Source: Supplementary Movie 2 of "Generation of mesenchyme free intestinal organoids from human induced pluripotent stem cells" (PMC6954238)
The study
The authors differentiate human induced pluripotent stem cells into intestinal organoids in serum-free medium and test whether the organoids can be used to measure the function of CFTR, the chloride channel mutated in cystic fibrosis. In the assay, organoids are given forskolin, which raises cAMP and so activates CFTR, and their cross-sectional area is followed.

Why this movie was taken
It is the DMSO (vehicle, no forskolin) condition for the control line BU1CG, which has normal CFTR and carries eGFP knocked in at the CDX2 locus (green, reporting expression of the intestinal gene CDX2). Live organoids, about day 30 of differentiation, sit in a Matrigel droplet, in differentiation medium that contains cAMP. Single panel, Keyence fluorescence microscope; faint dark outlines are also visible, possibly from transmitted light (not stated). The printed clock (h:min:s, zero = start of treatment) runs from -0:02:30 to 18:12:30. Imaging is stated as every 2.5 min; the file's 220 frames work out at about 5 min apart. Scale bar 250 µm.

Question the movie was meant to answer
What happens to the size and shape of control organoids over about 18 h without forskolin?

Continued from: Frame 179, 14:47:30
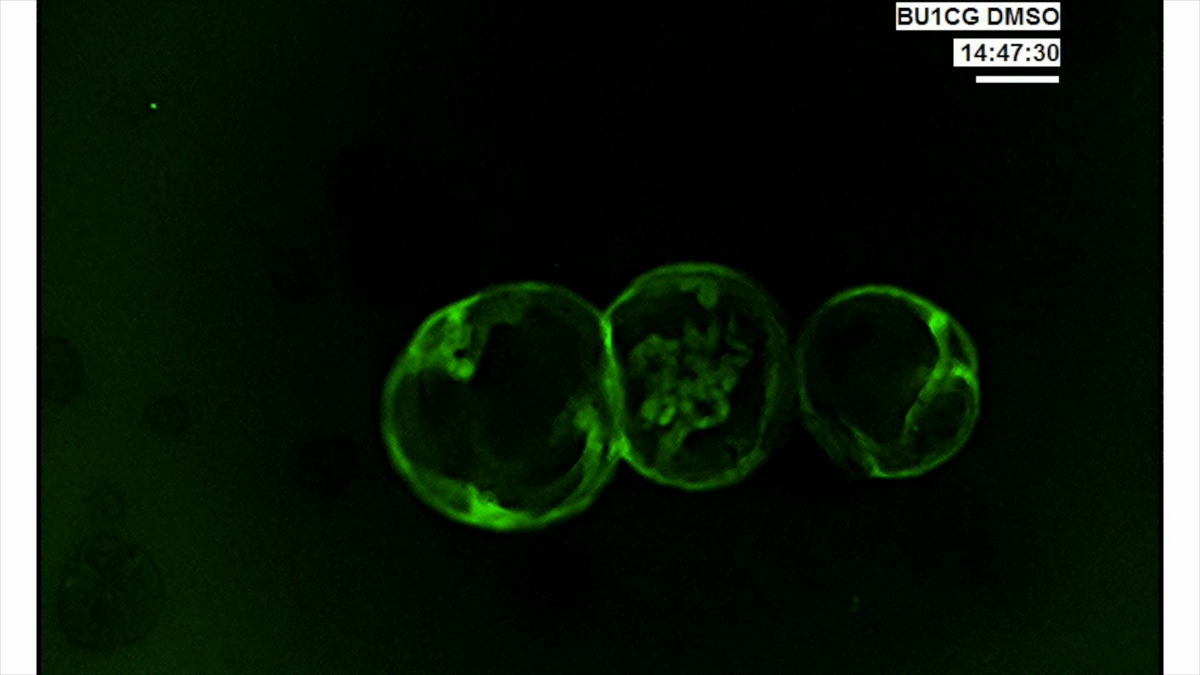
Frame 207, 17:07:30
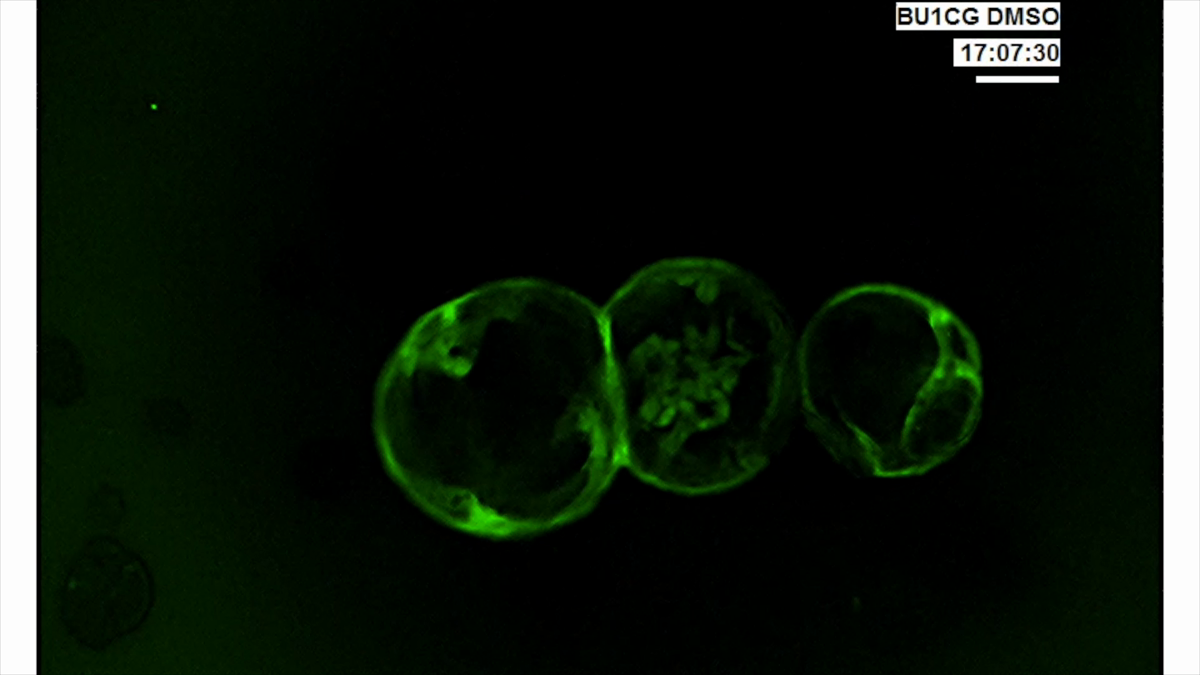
Two sacs lose volume abruptly while their neighbours keep filling. The rightmost organoid grows until about 16:22, then shrinks by 5 to 6% in area within five minutes, its walls drawing in all round and its inner partition bowing more sharply. It has refilled only slightly since, so it ends near its size at 14:47. Between 16:47 and 16:52 the weakly reporting sphere, which had grown to about 1.5 times its starting area, narrows by about 15%, losing roughly a quarter of its area, and its wall looks thicker and buckled. Sudden loss of lumen fluid through a local breach or opened junctions is the likeliest cause, since secretion or absorption rarely changes volume that fast; contraction could add to it. The left and middle organoids do not shrink, so neither an osmotic shift in the medium nor a general focus change explains it.

Basal secretion still outpaces absorption in those two. Over 140 minutes the left one gains roughly 4% across and the middle one about 3 to 4%. The left sac's expansion corresponds to about 0.6 to 0.7 µl per cm² per hour, so the slowing noted at 14:37 has continued. A dark pocket opens inside its lower clump, probably as stretching parts folded tissue.

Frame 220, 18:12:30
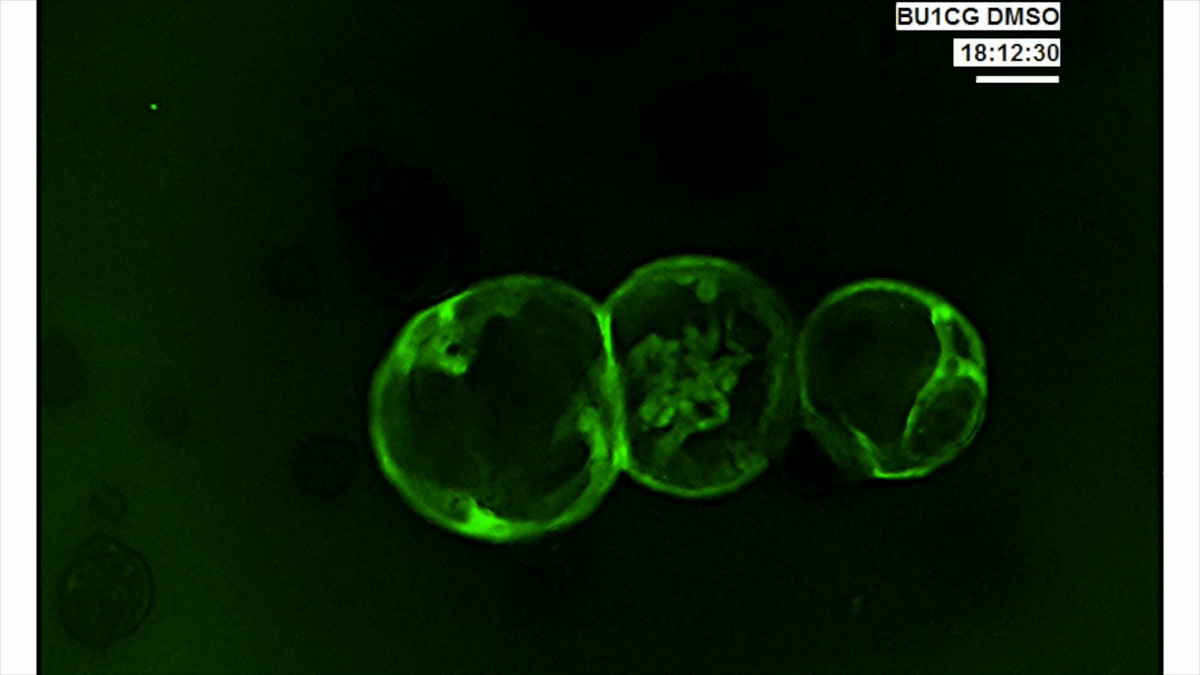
Basal secretion probably still outpaces absorption 18 hours after vehicle. Over 65 minutes the left and middle organoids gain about 2% across, and the rightmost about 3%, though edges look slightly wider because the whole image brightens at the end. The left sac's expansion corresponds to about 0.6 µl per cm² per hour, roughly half its early pace, so drive may be easing, or leak and wall stiffness rising, but filling has not stopped. The rightmost organoid is back at about its size before the sudden loss near 16:25, so its wall evidently resealed and secretion refilled it. Its smaller lobe stays partitioned.

The weakly reporting sphere refills by no more than 1 to 2%, so its deflation was a single step and not a progressive collapse.

Overall, the left organoid's area has grown a little over threefold, the rightmost's about 2.6-fold and the middle one's about twofold, by gradual filling and unfolding interrupted in the rightmost by brief partial losses. With normal CFTR and cAMP already in the medium, a forskolin response must be judged against this substantial baseline; without a CFTR inhibitor, this movie cannot show how much depends on CFTR.

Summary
Each organoid is a sealed epithelial sac. In intestinal epithelium, cAMP opens apical CFTR; chloride enters the lumen, and sodium and water follow. Growth of these control organoids without forskolin therefore probably reflects basal secretion exceeding absorption. Healthy-donor intestinal organoids likewise keep large lumens in standard culture, while untreated cystic fibrosis organoids have small ones (PMC10572896).

The three strong CDX2-eGFP expressors inflated for 18 hours. By 5:07 the left one had gained about 60% in area, with its lumen opening between clumps on the wall. By 12:22 it was about 2.7-fold its starting area, and by 18:12 about 3.3-fold, filling at roughly 1.1 to 1.3 µl per cm² per hour early on and about half that at the end. The middle one roughly doubled while its flank indentation smoothed. The rightmost grew about 2.6-fold. Its crease lay against a faint neighbour until about 11:27, when the flank bulged past that neighbour within minutes.

Filling was not uninterrupted. The rightmost shrank by about 6% in area after 4:00, slightly near 9:30, and by 5 to 6% within five minutes near 16:25, refilling each time. The weakly reporting lower-left sphere grew about 1.5-fold, then lost roughly a quarter of its area between 16:47 and 16:52. Reporter brightness changed with the background, so it says little about CDX2 expression.

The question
Without forskolin, these control organoids swell about two- to threefold in cross-sectional area, lose folds and become rounder. The movie answers this clearly for the three bright organoids: compare -0:02:30, 5:07:30, 12:22:30 and 18:12:30. It answers only partly for the culture as a whole, because several small faint spheres change little and others are hidden or out of focus.

The cause remains open. The paper's other movies help but vary: vehicle-treated organoids labelled ΔF508 (RC-204) gained only about a third in total area, which fits a CFTR share, yet those labelled corrected (RC204-corr) showed no net gain, one swelling and then collapsing. A few BU1CG organoids given forskolin grew very roughly 1.4- to 2-fold, but they started already distended. Other chloride channels, osmosis or growth could contribute; iPSC-derived cystic fibrosis organoids also form lumens at baseline, suggesting non-CFTR channels (PMC8699884). Without an inhibitor and matched starting sizes, CFTR's share cannot be fixed.

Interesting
1. Strong reporters swell more than weak ones: two- to threefold, against about 1.5-fold in the lower-left sphere and little visible change in smaller faint ones. CDX2-high epithelium may secrete more or leak less. The difference is fairly clear, but the cause is uncertain, with few organoids and starting size as a confounder. Test: sort by eGFP, measure CFTR, and image swelling in 3D with a CFTR inhibitor.

2. Single sacs lose volume suddenly while their neighbours keep filling, and the rightmost refills within about 90 minutes. This suggests local leaks that reseal, so one late time point could underestimate secretion (moderate to high confidence in the loss, lower in the leak). Test: fill the lumen with dextran and image escape, with junction and actin reporters.

3. The rightmost organoid keeps an inner partition as it rounds out. It may divide two lumens filling separately, in which case outer area would combine two compartments (low to moderate confidence, from one plane). Test: inject dye into one lobe and look for spread, with ZO-1 and apical actin staining.

4. The middle organoid's inner mass barely spreads while its wall expands, so it is probably not face-on wall but cohesive shed cells or infolded epithelium (moderate confidence). Test: confocal imaging with nuclear, E-cadherin and cell-death markers.

